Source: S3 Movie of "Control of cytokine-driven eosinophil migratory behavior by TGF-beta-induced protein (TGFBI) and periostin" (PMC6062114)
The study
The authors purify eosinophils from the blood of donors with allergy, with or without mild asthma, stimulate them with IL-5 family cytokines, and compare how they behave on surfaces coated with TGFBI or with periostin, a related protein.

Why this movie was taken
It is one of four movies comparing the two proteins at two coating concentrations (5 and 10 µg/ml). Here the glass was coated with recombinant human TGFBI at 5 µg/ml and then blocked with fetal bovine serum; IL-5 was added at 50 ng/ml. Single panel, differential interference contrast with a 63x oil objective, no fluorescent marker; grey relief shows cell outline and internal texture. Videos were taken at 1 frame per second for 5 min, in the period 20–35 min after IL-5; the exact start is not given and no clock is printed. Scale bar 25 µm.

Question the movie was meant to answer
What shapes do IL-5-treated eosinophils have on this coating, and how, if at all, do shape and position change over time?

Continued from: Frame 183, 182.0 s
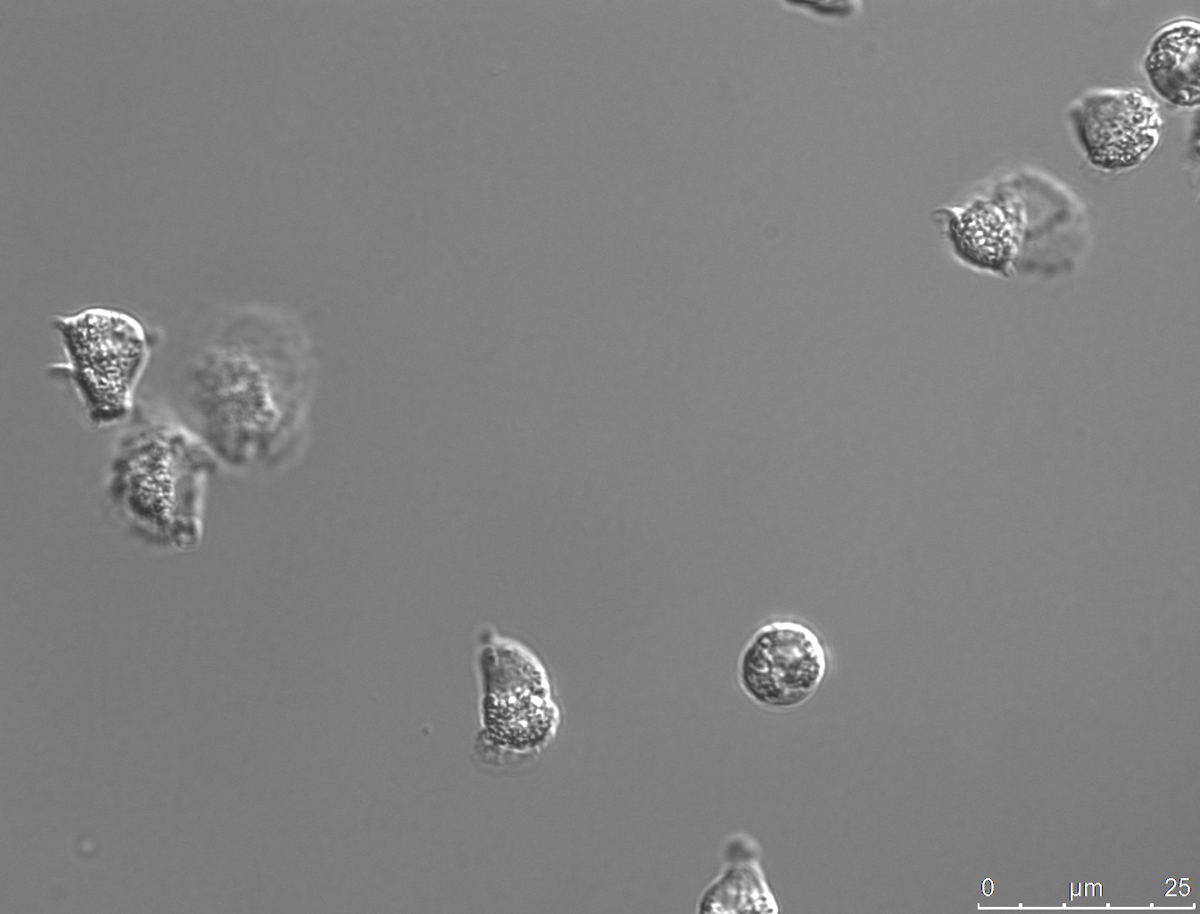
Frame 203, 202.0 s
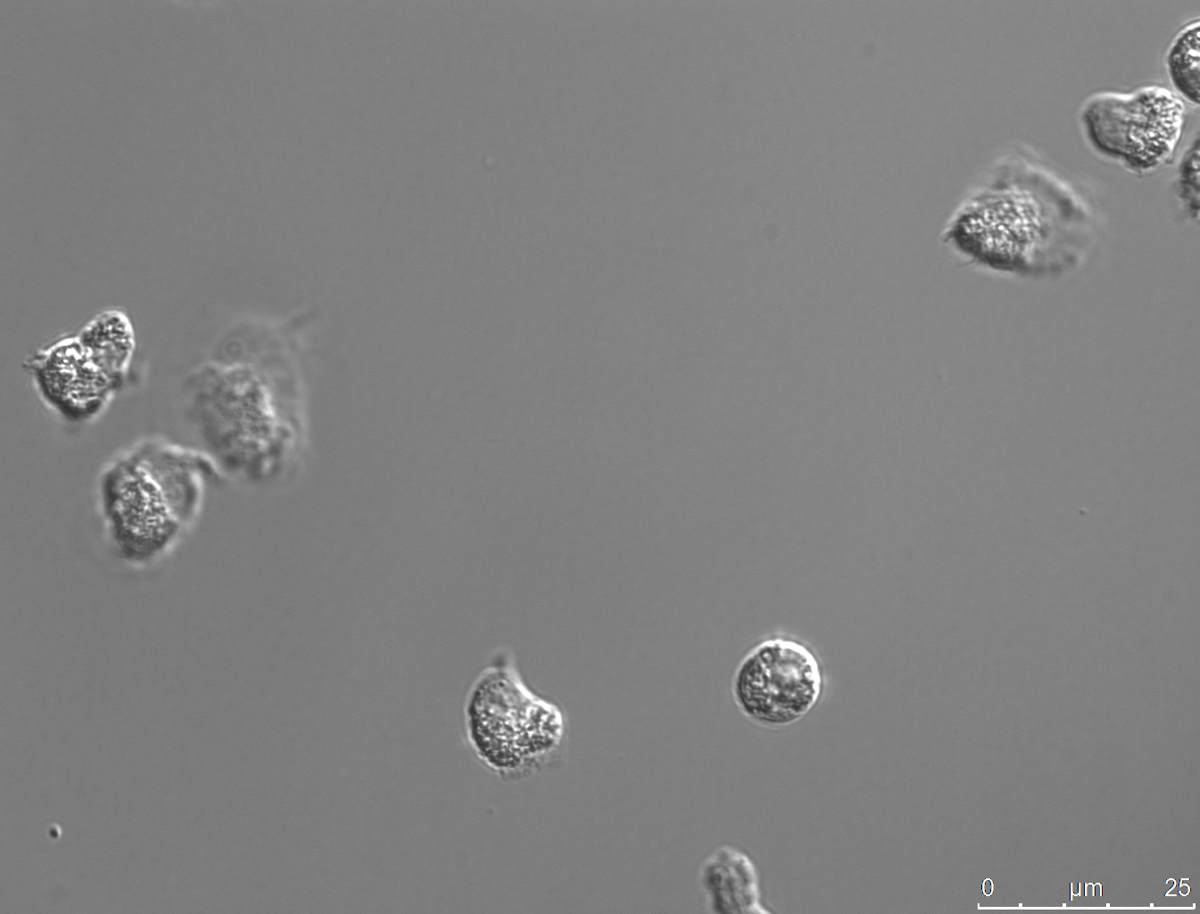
The eosinophils mostly change shape without much travel, and the central cell's crawl stalls. Its veil shrinks to a fingered fringe by about 185 s and its rear narrows to a stalk and comes in 3–4 µm, but its front gains only about 1 µm, less than the round cell's 2 µm slide. Granules refill its smooth zone and a granular side lobe bulges out by 199 s, probably as a competing protrusion.

The lone broad cell relaxes: from about 192 s its granules spread back toward the sheet and its spike blunts, while the far margin holds. Contraction and release over an attached base is therefore not peculiar to the pair's lower cell. That cell absorbs its leg by about 192 s and rounds up, still joined to its spread neighbour by a curved arm.

The cell above them draws in its taper, pinches into two granule-filled lobes and shifts about 3 µm away. The second round cell's neighbour notches into smooth and granular lobes. The lowest cell's knob widens into a textured cylinder, so its smooth ends are not fixed compartments.

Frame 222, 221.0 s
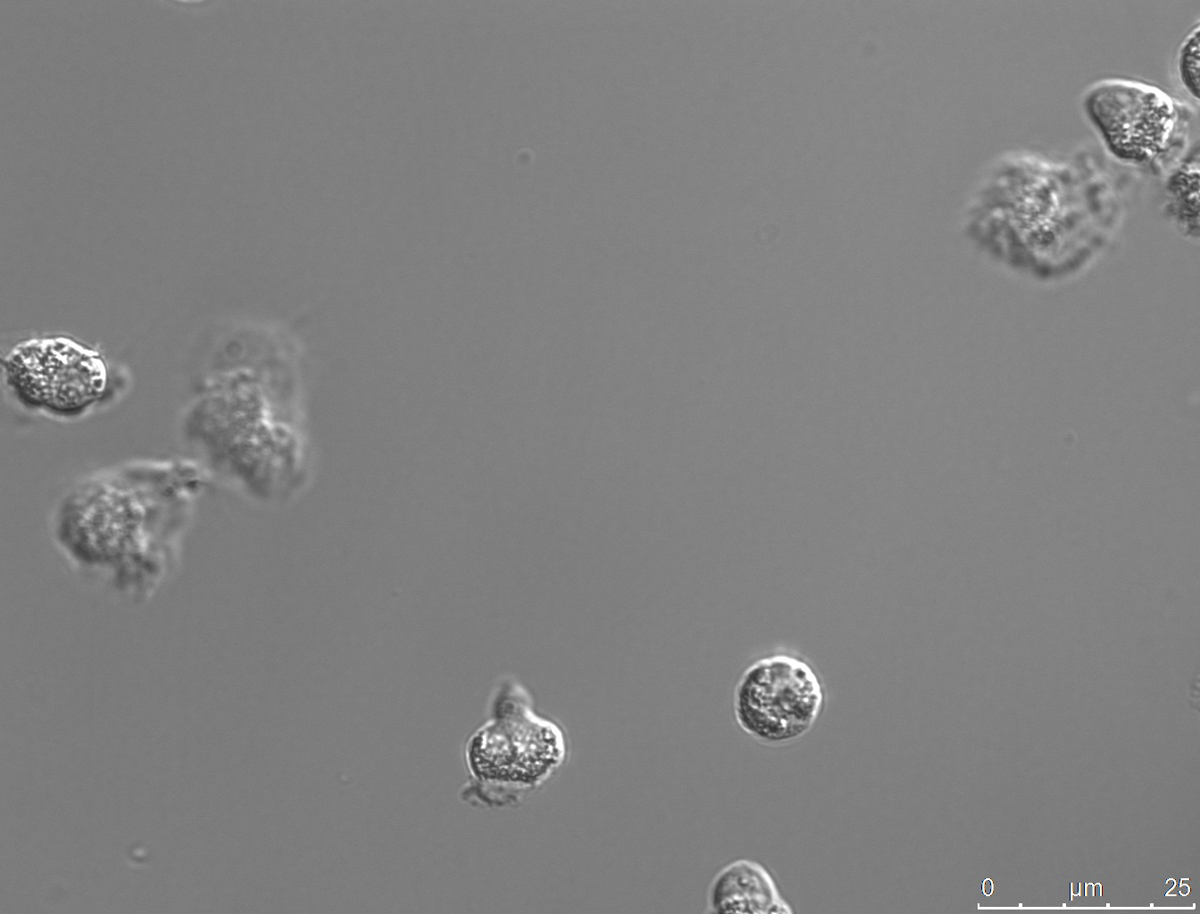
The two spread eosinophils now re-spread together, so contraction gives way to release in both. The pair's lower cell loses its compact, in-focus mass from about 212 s: granules fan out, its outer margin advances about 5 µm, and a granule-filled leg forms, while a thickened arm stays near its neighbour. The lone broad cell sends granules through its clear sheet, whose far margin pushes out about 4 µm as the formerly spiked margin draws in about 2 µm. That sheet is therefore not just a passive anchor; relaxing cortical tension probably lets new protrusion refill it.

The central cell resolves its competing lobe, absorbing it by about 212 s. Its granules crowd forward, the smooth rear cone pinches into a knob by 221 s, and a forked veil reopens. Both ends advance about 3 µm against the round cell's 2 µm slide, so renewed crawling is modest at best.

The cell above the pair fuses its two lobes into a granule-filled oval and travels about 3 µm, leaving a small trailing tuft, perhaps a retracting rear.

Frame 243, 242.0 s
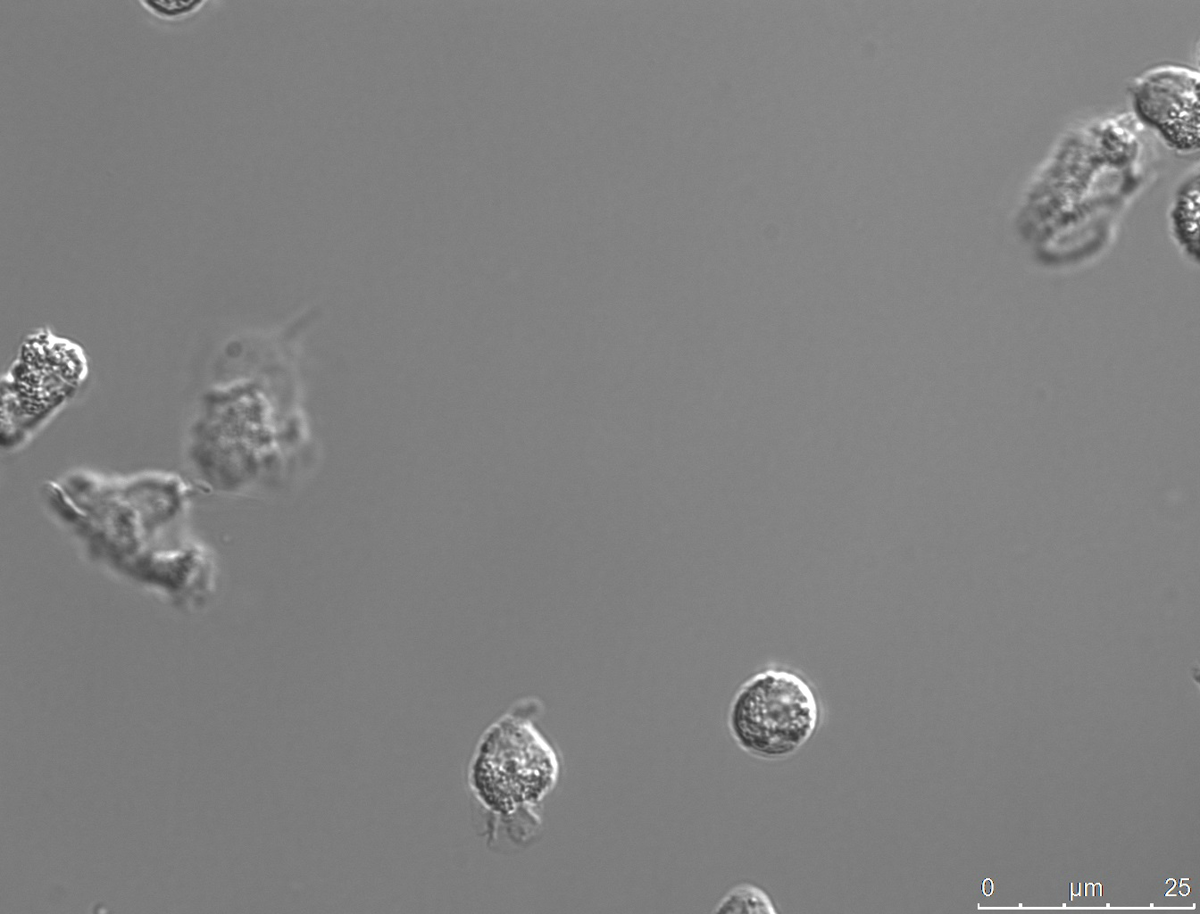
The two re-spread eosinophils gather again, so their release was brief. From about 228 s the lone broad cell draws in one side by about 6 µm and elongates toward its polarized neighbour. Granules collect at that end, leaving granule-poor zones edged by thick rims, perhaps folded sheet or ruffles. The pair's lower cell turns from a rounded fan into a triangle by about 232 s, with a sharp corner spike and an inward-curving edge. That shape suggests cortical tension between a few remaining attachments, although one corner shifts about 7 µm, so not all are fixed. Its neighbour also compacts its granules, while a thin process at its opposite margin becomes clearer, perhaps a retraction fibre.

The central cell smooths its knob into a cone by 232 s, then bends the tail and forms a small cap. Its fringe extends about 5 µm as finger-like processes, but its body moves only about 2 µm, matching the round cell's slide. Protrusion here is therefore not yet clear crawling. The cell above the pair stretches into a granule-filled rod, losing its tuft.

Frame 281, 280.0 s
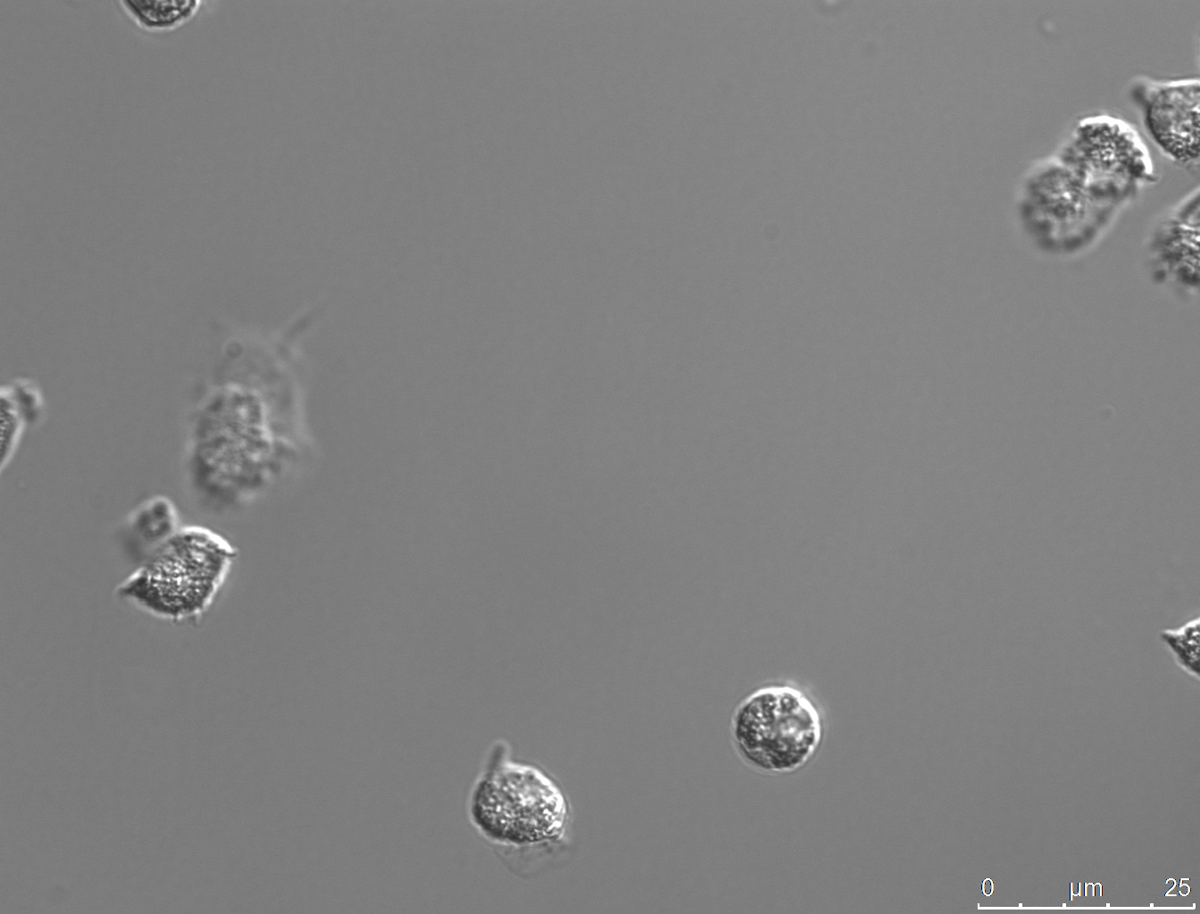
The pair's lower eosinophil abandons its flattened form. From 248 s its granules pour into one corner, and by 261 s they form a sharp, compact body with short spikes. The granule-poor sheet left behind shrinks to a knobbed lobe about 5 µm wide, and the thin strand toward its neighbour is lost. Actomyosin contraction probably finished the pull once the far corner, drawn in by about 9 µm, let go. "Spread" and "in-focus" therefore look like interchangeable states and not the separate groups I described at 10 s. The neighbour stays spread, its thin process fixed.

The lone broad cell follows part of this path: granules sharpen at one end by about 261 s, then fill the blurred far lobe too, leaving a waist.

The central cell narrows its rear to a slim stalk while a broad veil replaces its fingers. Its rear comes in about 5 µm and its body advances nearly 4 µm, against the round cell's 2 µm slide, while its front gains only 1–3 µm. The body is thus catching up with the earlier protrusion, so crawling resumes. The cell above the pair pinches off a necked knob by 261 s as it leaves the field.

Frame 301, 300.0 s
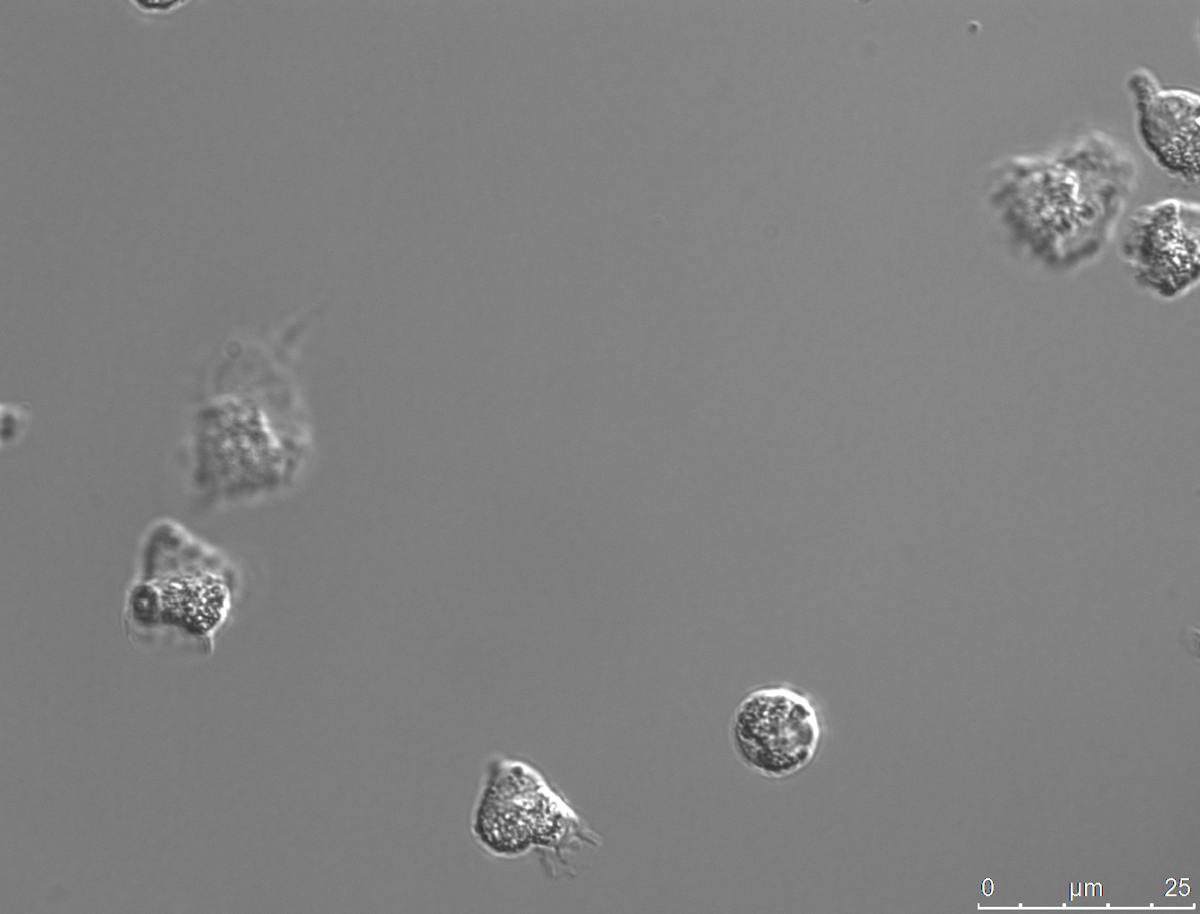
The lone broad eosinophil re-spreads, probably as cortical tension relaxes and new protrusion fills in. Its sharp lobe blurs from about 283–287 s, its granules shift into the far lobe, and by 300 s the waist is gone and a ragged margin has advanced 3–4 µm. Its contraction was therefore reversible.

The pair's lower cell reabsorbs its knobbed lobe, which opens into a broad granule-poor zone by about 290 s, so the lobe was not a shed remnant. Its granules band together away from its neighbour, a smooth bead forms at one side, and its body moves about 3 µm off. The neighbour stays spread.

The round cell barely moves now, so drift has slowed or this cell has attached; the movement of the others is thus probably active. The central cell draws its stalk into a cone and swings its front into a finger-edged lobe by 297 s, with little body travel.

Over five minutes, most cells remodelled continually and crawled only intermittently. Polarity was short-lived in most of them, but the central cell kept a knob, stalk or cone at the same trailing end throughout.

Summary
Human eosinophils about 20–35 min after IL-5 remodel themselves within seconds. Probably actin pushes out veils and fingers, actomyosin contraction necks and shortens the body, and granules pour between the compartments.

At 0 s most in-focus cells carry a smooth knob, one is round, and three are spread and blurred. The pair's lower cell gathers its granules at 13–20 s, releases by 26 s, gathers by 44 s and releases by 54 s. The lone broad cell gathers granules at a spiked edge by about 113 s and releases them by 135 s, then contracts from 153 s and relaxes from 192 s. By 261 s the pair's lower cell has pulled into a compact body, so spread and compact forms are interchangeable.

The round cell slides about 39 µm without changing shape while the lone broad cell ends near its start, so the stage did not drift. Particles in suspension stream in nearly the round cell's direction, at about 1 µm/s early and more slowly after 200 s, which points to fluid flow. The central cell travels about 57 µm in a similar direction, consistent with crawling added to passive drift. Most cells lose and rebuild their axes, but this one keeps its knob, stalk or cone at the trailing end.

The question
For shape, this movie answers clearly. The cells are knobbed and polarized, angular, two-lobed, spread or round (0, 54 and 113 s), and all but two round cells keep changing form, including the spread ones (182–300 s).

For position, it answers partly. Some cells crawl: the central cell outruns the round cell (113–182 s), and one upper-edge cell moves against the drift until it leaves the field (54–182 s). Spread cells shift less, by about 3 µm net for the lone cell, 10–12 µm for the granule mass of the pair's upper cell and roughly 20 µm for the pair's lower cell. Drift blurs the rest.

With about ten cells and no uncoated, serum-only or periostin comparison here, nothing can be credited to TGFBI specifically.

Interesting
1. Spread cells gather and release their granules repeatedly, at first about every 30 s, later irregularly. This could be pulsed actomyosin contraction, perhaps calcium-linked, that probes the coating. I am confident of the cycles and unsure of the cause. Blebbistatin or ROCK inhibition, calcium imaging and TIRF of adhesions would test it.

2. Knobs form, vanish and recur in most cells, often at the end trailing in the drift. They may be nucleopods, uropods that sit beside the nucleus (PMC5466952), or weak tethers stretched by flow. Reversibility is clear, but the position of the nucleus is a guess because granules sometimes fill the smooth zones. A live nuclear dye, an αMβ2 activation marker and controlled flow would separate these.

3. One cell stays round for 5 min, and its slide slows from about 0.2 µm/s to 0.03 µm/s in the last 50 s. It may be an IL-5 non-responder. The slowing of suspended particles favours fading flow, but the cell may also be starting to attach. A second round cell enters at the edge, and the cause is uncertain for both. Tracer beads, IL-5 receptor staining, a viability dye and longer imaging would help.

